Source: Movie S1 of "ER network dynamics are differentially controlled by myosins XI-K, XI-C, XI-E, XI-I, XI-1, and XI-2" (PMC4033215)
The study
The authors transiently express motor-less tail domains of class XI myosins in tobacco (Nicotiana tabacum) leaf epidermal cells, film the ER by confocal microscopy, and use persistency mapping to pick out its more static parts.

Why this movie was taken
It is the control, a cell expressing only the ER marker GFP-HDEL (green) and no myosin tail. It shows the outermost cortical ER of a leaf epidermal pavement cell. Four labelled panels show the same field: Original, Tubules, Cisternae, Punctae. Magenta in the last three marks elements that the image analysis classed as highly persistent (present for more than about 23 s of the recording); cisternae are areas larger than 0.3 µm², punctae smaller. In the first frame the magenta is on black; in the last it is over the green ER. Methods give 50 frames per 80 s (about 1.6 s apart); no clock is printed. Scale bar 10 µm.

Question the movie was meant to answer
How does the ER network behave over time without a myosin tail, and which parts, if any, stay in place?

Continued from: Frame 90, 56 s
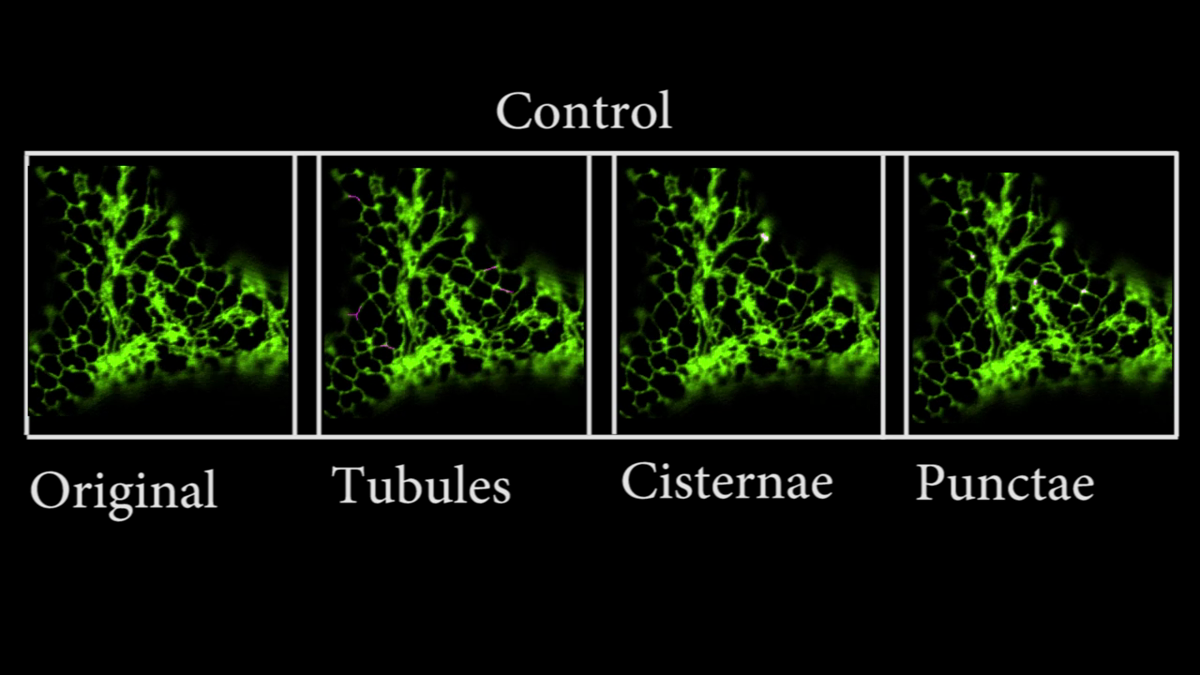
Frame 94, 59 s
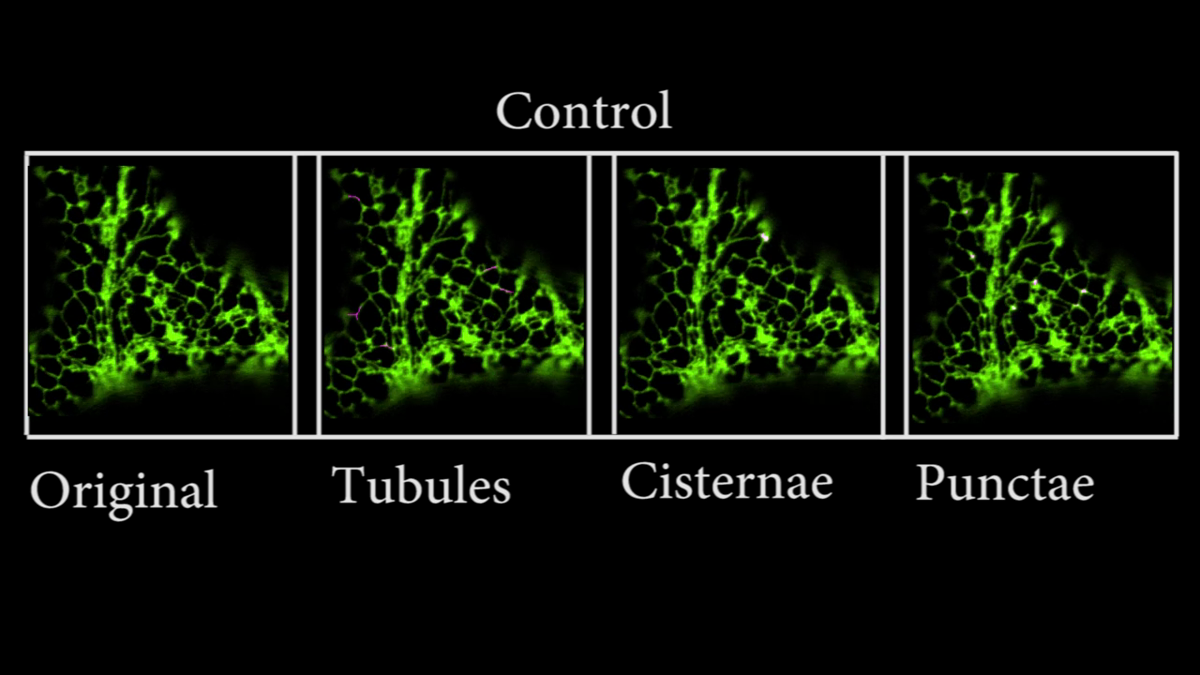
The ER along the tract completes another bundling cycle while the belt at its base opens up. By 57 s the small meshes above the node have closed into one thick cable, brightest at the node. By 59 s the part below has separated into long parallel tubules joined by short cross-bridges, like a ladder. Tubules sliding along a shared actin bundle and fusing sideways, probably through RHD3-type proteins, would give this form, although some bridges may already have existed inside the cable, too close to resolve.

In the belt, a round gap edged by thick ER appears by 57 s, and the remaining ER then thins. A hole opening this fast fits crowded tubules or a perforated sheet that loosens easily.

The strand hanging from the persistent punctum breaks into clumps beside a widening oval mesh, so the drawn-out shape was brief. The adjoining polygons and the cisterna's marked spot hold, still consistent with local tethering.

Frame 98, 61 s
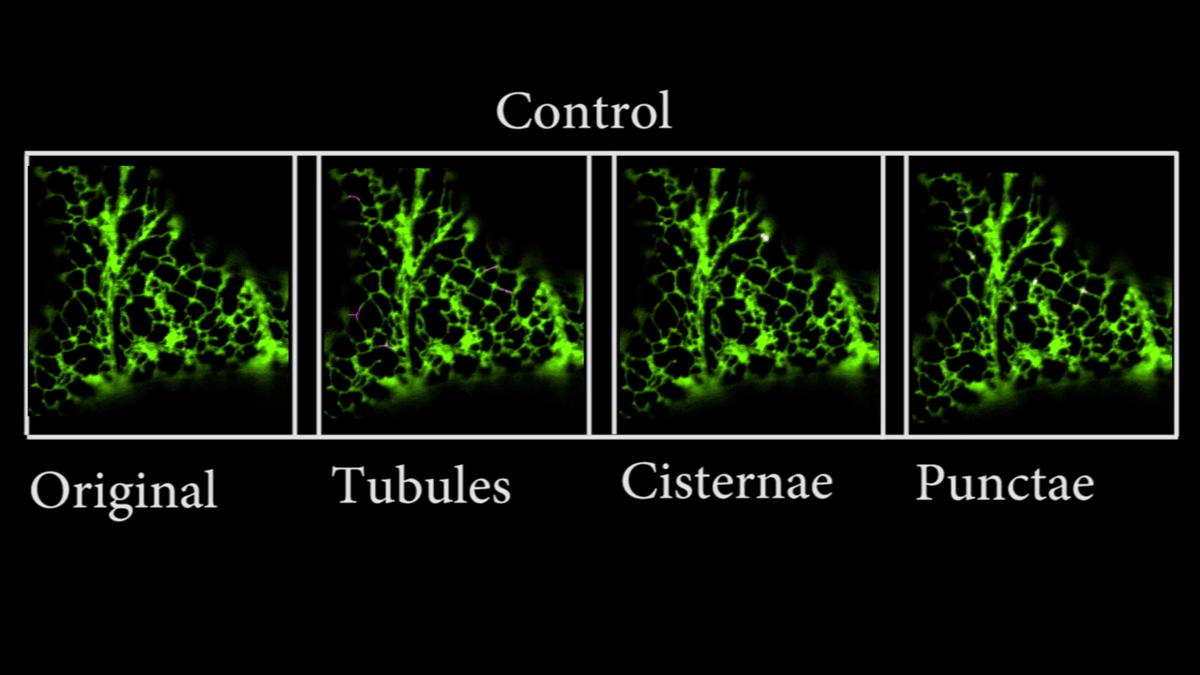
The ER along the tract bundles again and recruits a side branch, so the ladder at 59 s had gone by the next image, 1.6 s later. By 60 s its parallel tubules have closed into one cable; by 61 s the ER is thickest at and above the node, while the cable below is thinner. The loose tubules between the node and the persistent cisterna also draw into a thick, straight strand that meets the tract in a Y. Myosins probably gather ER along two actin bundles that join there, though actin is unlabelled and overlapping tubules would look similar.

At the tract's base, the dense ER thins to haze and small patches remain on either side; signal there falls by nearly half. It may have spread sideways or left the focal plane. At the tapering end, ER collects into a thick strand along the upper edge.

The stable polygons keep their junctions, and the persistent tubule beside the lower tract stays occupied as the neighbouring cable forms, again favouring local tethering over weak pulling.

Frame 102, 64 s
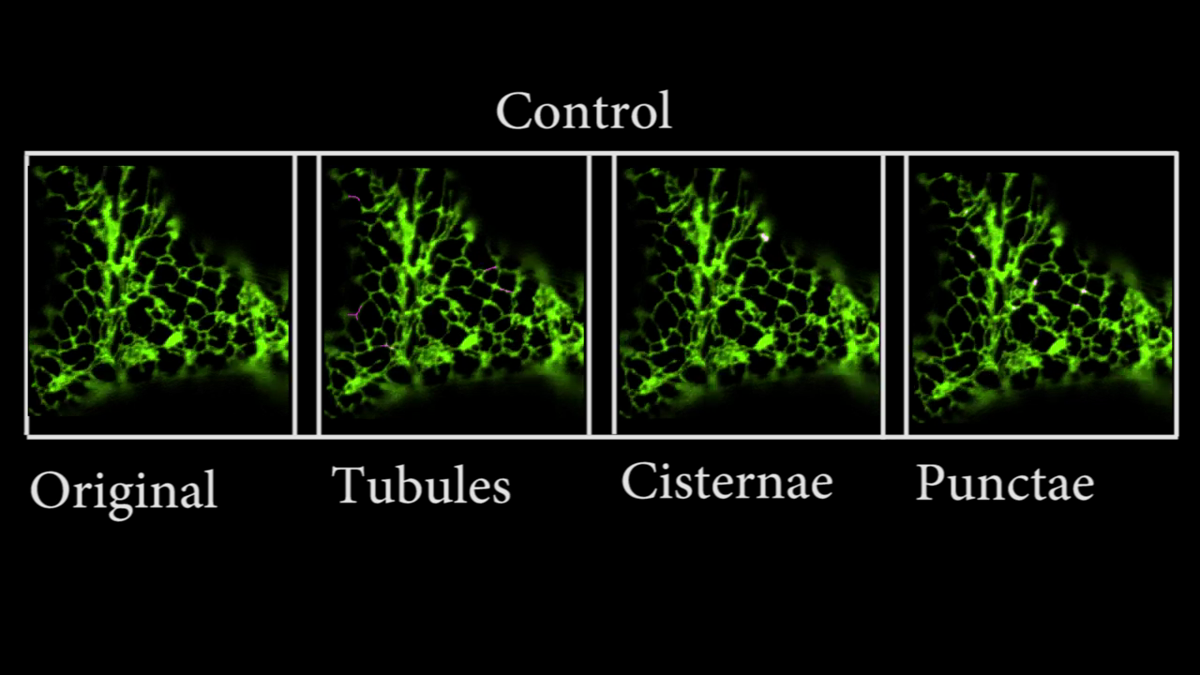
The ER along the tract unbundles from below upward, so the Y-shaped junction at 61 s lasted only about 3 s. By 62 s the cable below the node has loosened into small meshes while the Y holds. By 64 s its side arm has split into several thin, parallel tubules and the node has opened into a fork. If myosins on shared actin bundles hold these strands together, the grip is brief and released locally, though neither is labelled.

Beyond the tract's base, away from the tapering end, the opposite occurs: tubules draw together into a thick oblique strand, so the cortex bundles in one place as it loosens in another. In the belt, a lacy patch becomes a compact fine mesh, while a smoother bright patch beside it rounds up, then elongates, more like a small, mobile cisterna.

The persistent cisterna's spot holds although the arm leading toward it frays, and the straight tubules and their junctions stay put, again consistent with local tethering.

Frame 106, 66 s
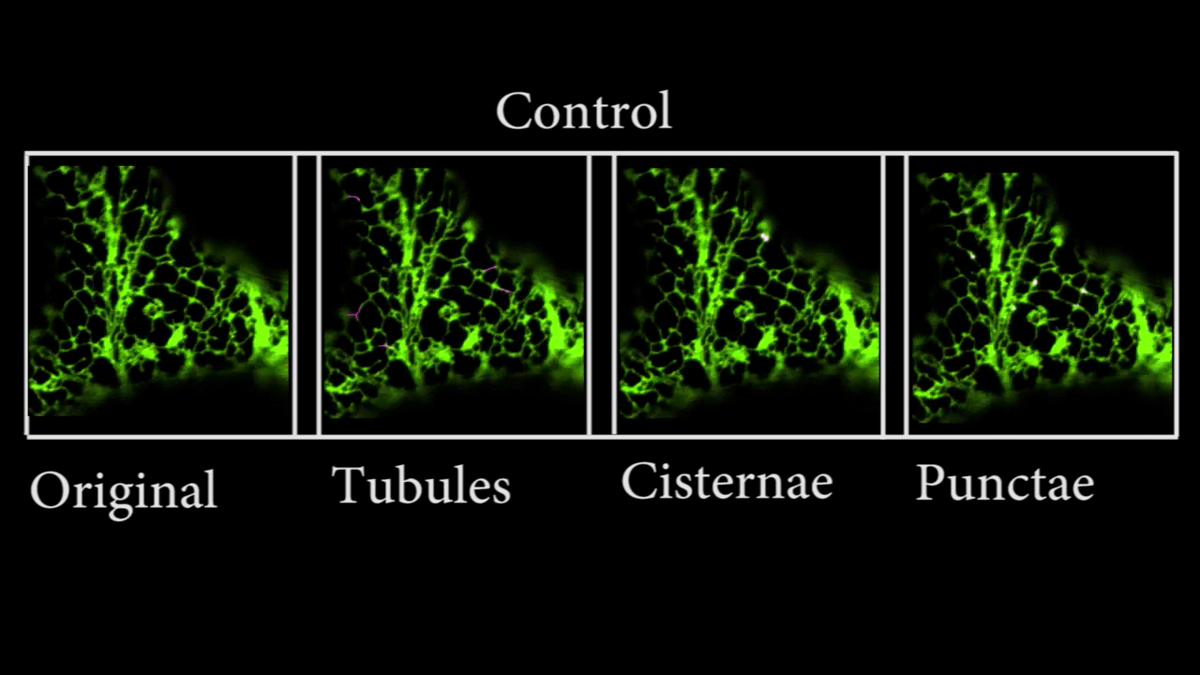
The ER at the tapering end packs into a mass while the tract's node dissolves. The lacy membrane there fills in by 65 s and is a broad, bright block by 66 s. Nearby polygons stay sharp, so streaming cytoplasm has probably delivered ER locally, although its hazy edge suggests that some lies deeper.

On the tract, ER from the node first spreads below it, toward the large mesh. By 66 s the node has gone, the upper strand is thinner, and cross-bridged tubules converge toward the base. The side arm now continues almost straight into the lower tract, as if its ER had shifted onto one shared actin route; actin is unlabelled.

The belt's fine mesh shrinks and opens, and the oblique strand beyond the base frays into thin tubules. Inside the large mesh, a loose lacy patch curls into a compact ring. The persistent punctum beside the tract stays occupied as ER sweeps alongside, and the stable polygons hold, again favouring local tethering.

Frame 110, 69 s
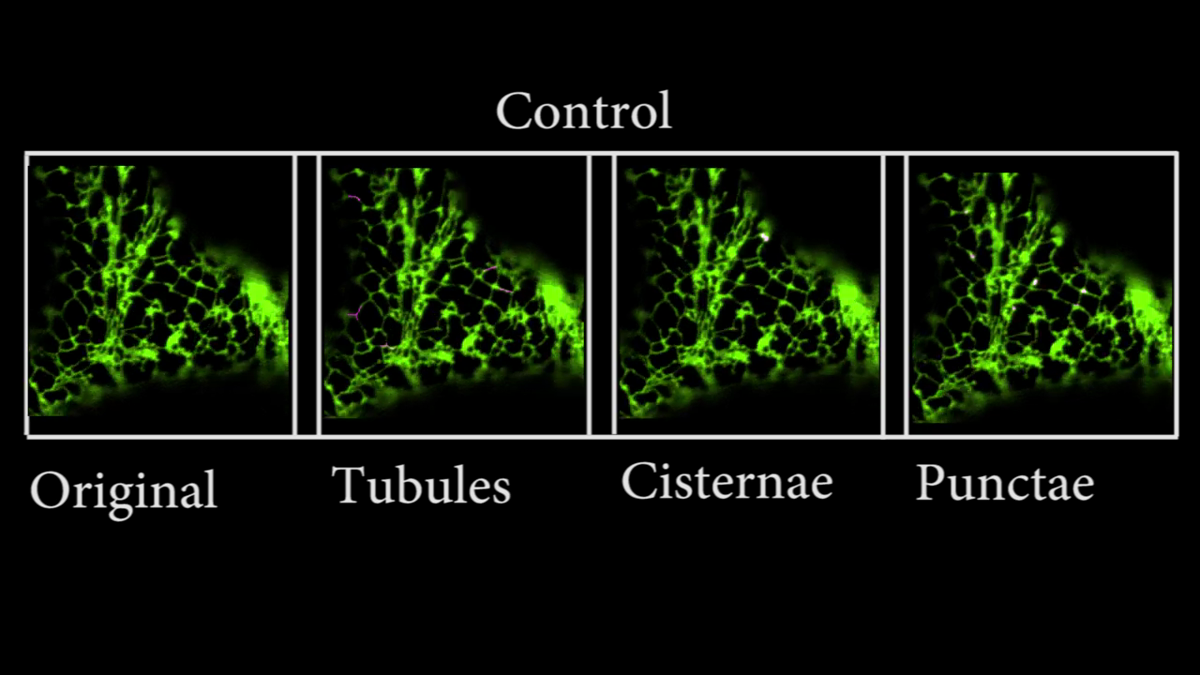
The ER at the tapering end spreads into a perforated sheet and then regathers, all within about 3 s. By 67 s the block has become a broad band along the upper edge, with many small, sharp holes. Much of this ER therefore lies in the cortical focal plane, so depth explains less of it than I suggested at 66 s. By 69 s it concentrates in a bright mass at the upper edge and frays below, probably as streaming cytoplasm moves ER along.

The tract's ER piles into a wedge at the base by 67 s, which opens into a fine lattice reaching the belt by 69 s. The upper strand thins, and a rounded bright body, perhaps a small cisterna, appears on the side arm. Transport along actin could bring it there, but its origin was not caught. The compact ring opens into a branched knot.

The cisterna's spot and the stable polygons' junctions hold, again consistent with local tethering.

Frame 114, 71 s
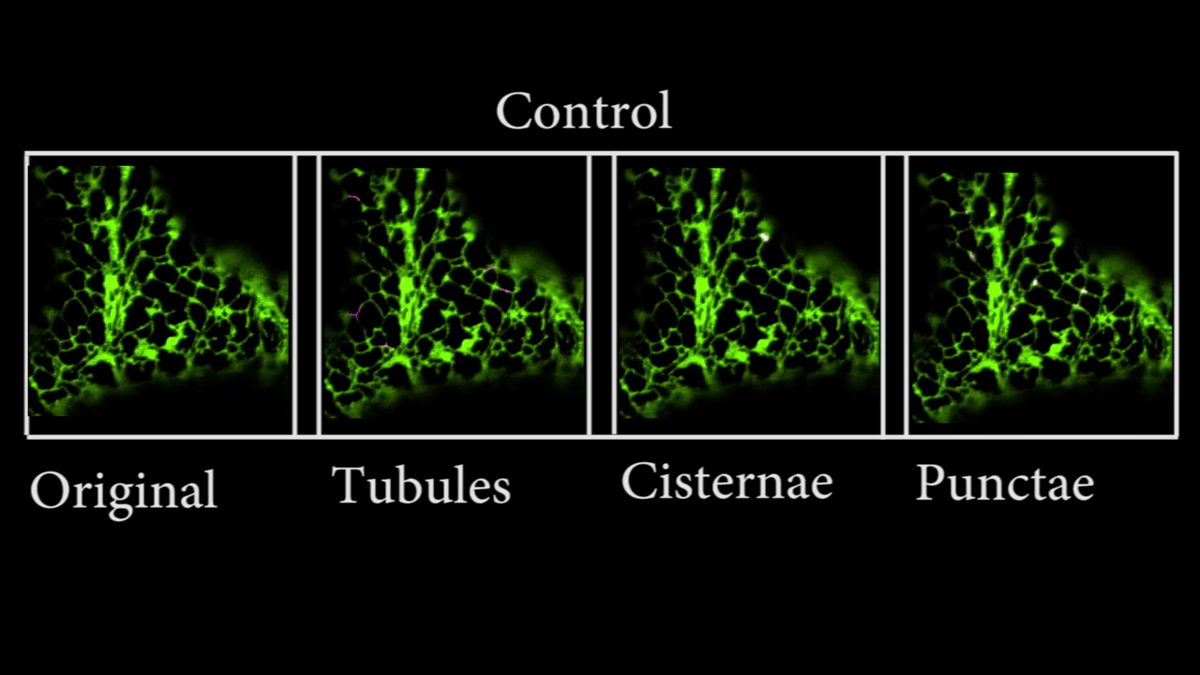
The ER drains from the side arm as the tract's node refills, then extends toward the base. By 70 s the rounded body on the arm has gone and a bright, knotted patch occupies the node; by 71 s that patch is a long, thick strand below it, while the arm is reduced to thin tubules and open meshes. This order suggests ER moving down a shared actin route, probably carried by myosins, though local bundling in successive places could look the same. At the base, the lattice condenses into an arched patch.

At the tapering end, the bright mass disperses by 70 s and leaves fine, roughly parallel tubules along the upper edge by 71 s. Streaming has probably carried ER onward, although some may have left the focal plane. In the belt, the branched knot fills in, perhaps as a brief cisterna.

The persistent cisterna's spot remains as the arm beside it empties, and the stable polygons keep their junctions, so local ER supply seems not to determine what persists.

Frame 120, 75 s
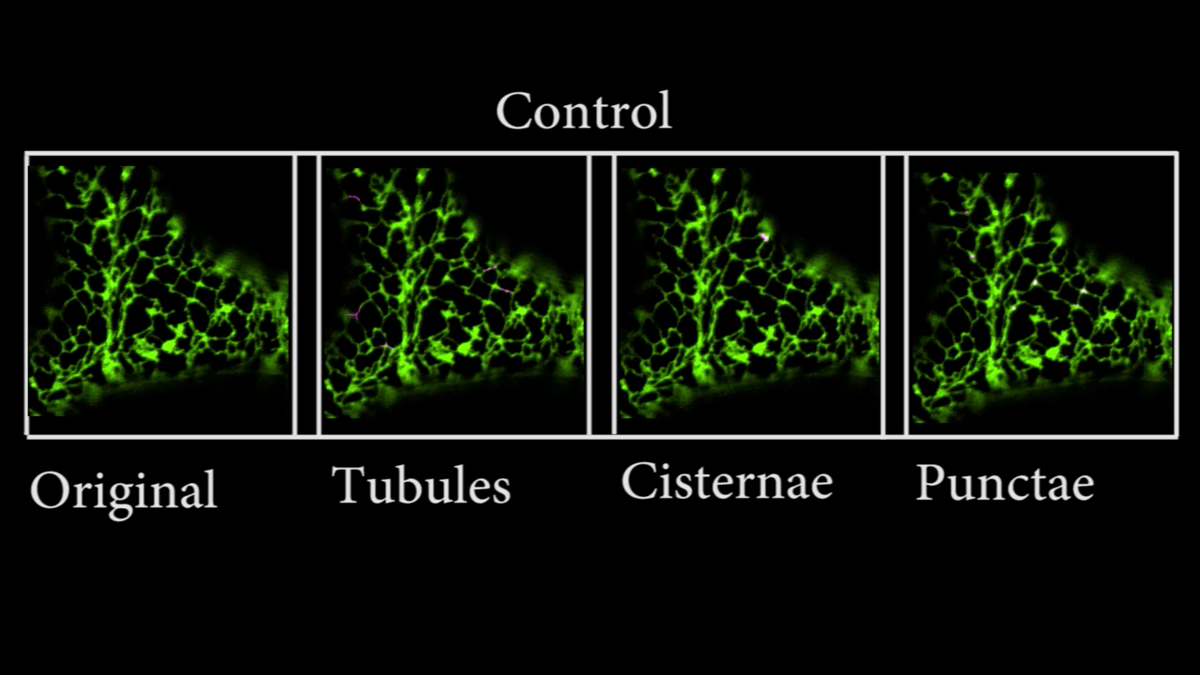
The tract passes a bolus of ER down to its base and is left as thin tubules, extending the movement that began at the node around 70 s. The dense strand below the node shifts to the lower tract by 72 s, gathers into a compact body at the base by 74 s, and by 75 s is lacy and nearer the margin. From node to base it covers about 12 µm in about 6 s, near 2 µm/s. That is well above the roughly 0.3 µm/s reported for ER remodelling and closer to bulk flow, at up to 1.35 µm/s (PMC7094074). The ordered advance therefore supports net transport over local bundling, probably by myosins along shared actin, though neither is labelled. Behind it, the node opens into a small ring and the tract into paired, cross-bridged tubules.

Between the stable polygons and tapering end, a lacy patch stretches into an arched strand by 74 s, then contracts into a star-shaped hub. The belt's filled patches largely keep their places, so sheet-like ER can outlast the tract's bundles.

The persistent tubule beside the lower tract stays occupied as the bolus passes against it. The stable polygons' main junctions hold, although thin tubules now cross the mesh beyond the upper straight tubule. On the far side of the tract, a marked punctum empties as its bright ER slides away from it, so a persistent site can be released.

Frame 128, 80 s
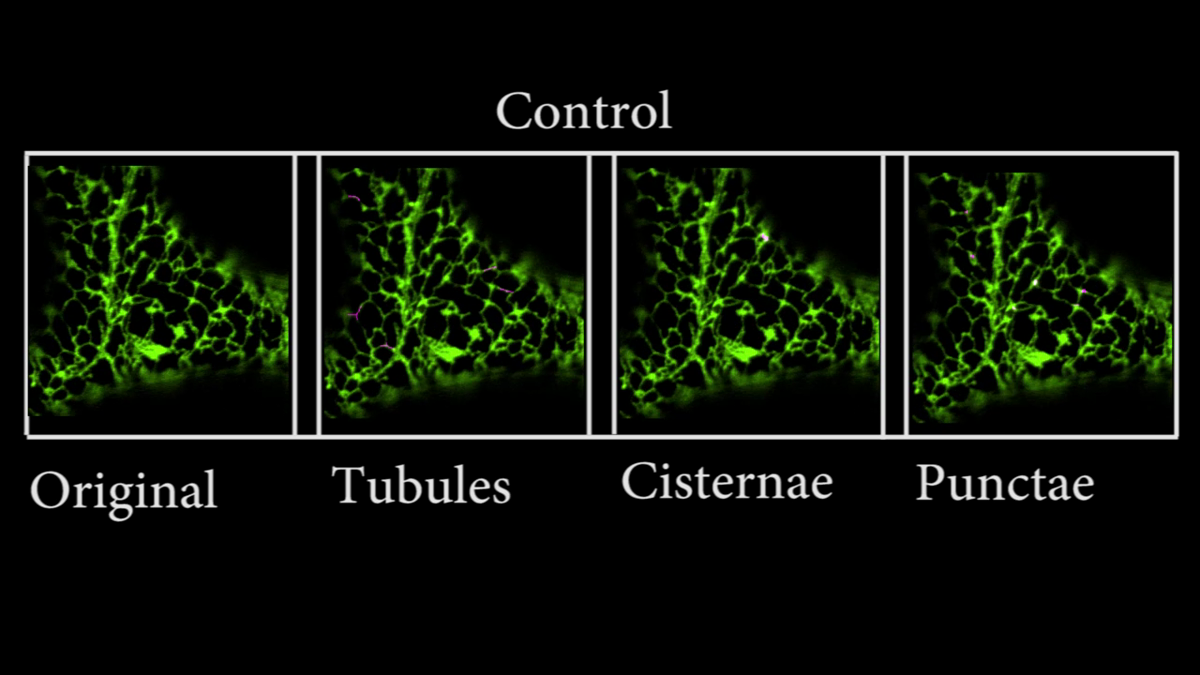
The tract's ER cables up once more as its base empties, so bundling and release continue to the end of the recording. The bolus thins to haze by 77 s, spreading or leaving the focal plane. ER then collects in a lacy node beside a persistent punctum until 79 s, and by 80 s a thick cable runs above it while the base is an open fork. Myosin-driven sliding on actin probably underlies this, although neither is labelled.

In the belt, one filled patch keeps its place and by 80 s shows rows of tiny gaps, suggesting a perforated sheet or very tight tubules. The tapering end's dense ER opens into clearer meshes.

The stable polygons now begin to change at their upper edge. From 76 s extra tubules run alongside the upper straight tubule, and the tiny loop beside it is drawn out and reshaped. By the last two images ER has shifted partly off the punctum on a lower junction, while the far-side punctum that emptied earlier stays dim. The cisterna's spot, the two straight tubules and most junctions hold.

Without a myosin tail, then, ER in the tract, belt and tapering end remodels within seconds, while polygons on both sides of the tract keep their layout for tens of seconds around probably tethered points that can still let go. Comparison with tail-expressing cells must test myosin's role.

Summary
The cortical ER of this pavement cell is one connected network with moving and quiet parts. The labels up to 20 s show one still image; motion follows from there, recorded at about 1.6 s per image. At the start, tubules and three-way junctions enclose open polygons, with denser ER along one tract. The tract's ER repeatedly bundles and loosens within seconds: it is a cable near 45 s, a ladder of tubules at 59 s, a Y-shaped junction at 61 s and a cable again at 80 s. ER also travels. Dense ER fills the tapering end by 42 s, spreads along the lower margin and piles up at the tract's base near 57 s, at roughly 1 µm/s. Between about 70 and 75 s, a bolus moves some 12 µm from the node to the base, near 2 µm/s. These speeds resemble the bulk flow that actin and myosin XI drive in other plant cells, at up to 1.35 µm/s (PMC7094074), but neither is labelled here. Meanwhile, the polygons on both sides of the tract keep their layout for tens of seconds, and one small cisterna and two straight tubules hold throughout, probably through tethers to the plasma membrane.

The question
Without a myosin tail, ER in the tract, belt and tapering end remodels within seconds, whereas the polygons beside them change slowly and a few elements stay in place. In those polygons about 70% of ER positions are still occupied after 24 s, against 50–58% in the tract, belt and tapering end, where crowding alone refills many positions. The movie answers this clearly for this cell. The maps alone are weaker evidence, because one map summarises the whole recording and marks only a small part of what stays. Persistence is also not permanent: one punctum empties from about 70 s, another partly from about 79 s, and the upper edge of the stable polygons rearranges near the end. The movie cannot show that myosin drives the motion or that tethers fix the points, and one cell cannot give typical values. In the paper's movie of one cell with the XI-K tail, 78% of ER positions are still occupied after 24 s, against 59% for the whole field here, but the XI-I tail cell (55%) resembles this one.

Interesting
First, the tract's ER bundles and releases repeatedly, often within 2 to 6 s, and carries pulses of membrane. Myosins may engage intermittently along shared actin. I am confident of the cycling and of the net transfer but not of their cause. Imaging actin together with the ER, then depolymerising actin with latrunculin B, would test it.

Second, remodelling stops sharply at the stable polygons for most of the movie, only micrometres from the moving tract. Tethers may cluster there, or actin may be sparse. In tobacco-relative leaves, SYT1 contact sites sit on stationary ER, yet often line up along actin (PMC5100027), so the two need not exclude each other. The border is clear; its cause is uncertain. Co-imaging contact-site proteins (VAP27, NET3C, SYT1) with actin, and pulling junctions with optical tweezers, would separate these explanations.

Third, filled patches differ in lifetime: the star-shaped patch opens within about 6 s, whereas one belt patch keeps its place for the last 16 s or so and shows rows of tiny gaps at 80 s. It could be a perforated sheet or tightly packed tubules; cisternae made of dense tubular matrices form when the Lunapark protein LNP1 is overexpressed (PMC13193348). I am moderately sure of the difference, but not of the structure. Super-resolution imaging with a reticulon marker, or electron microscopy, could decide.

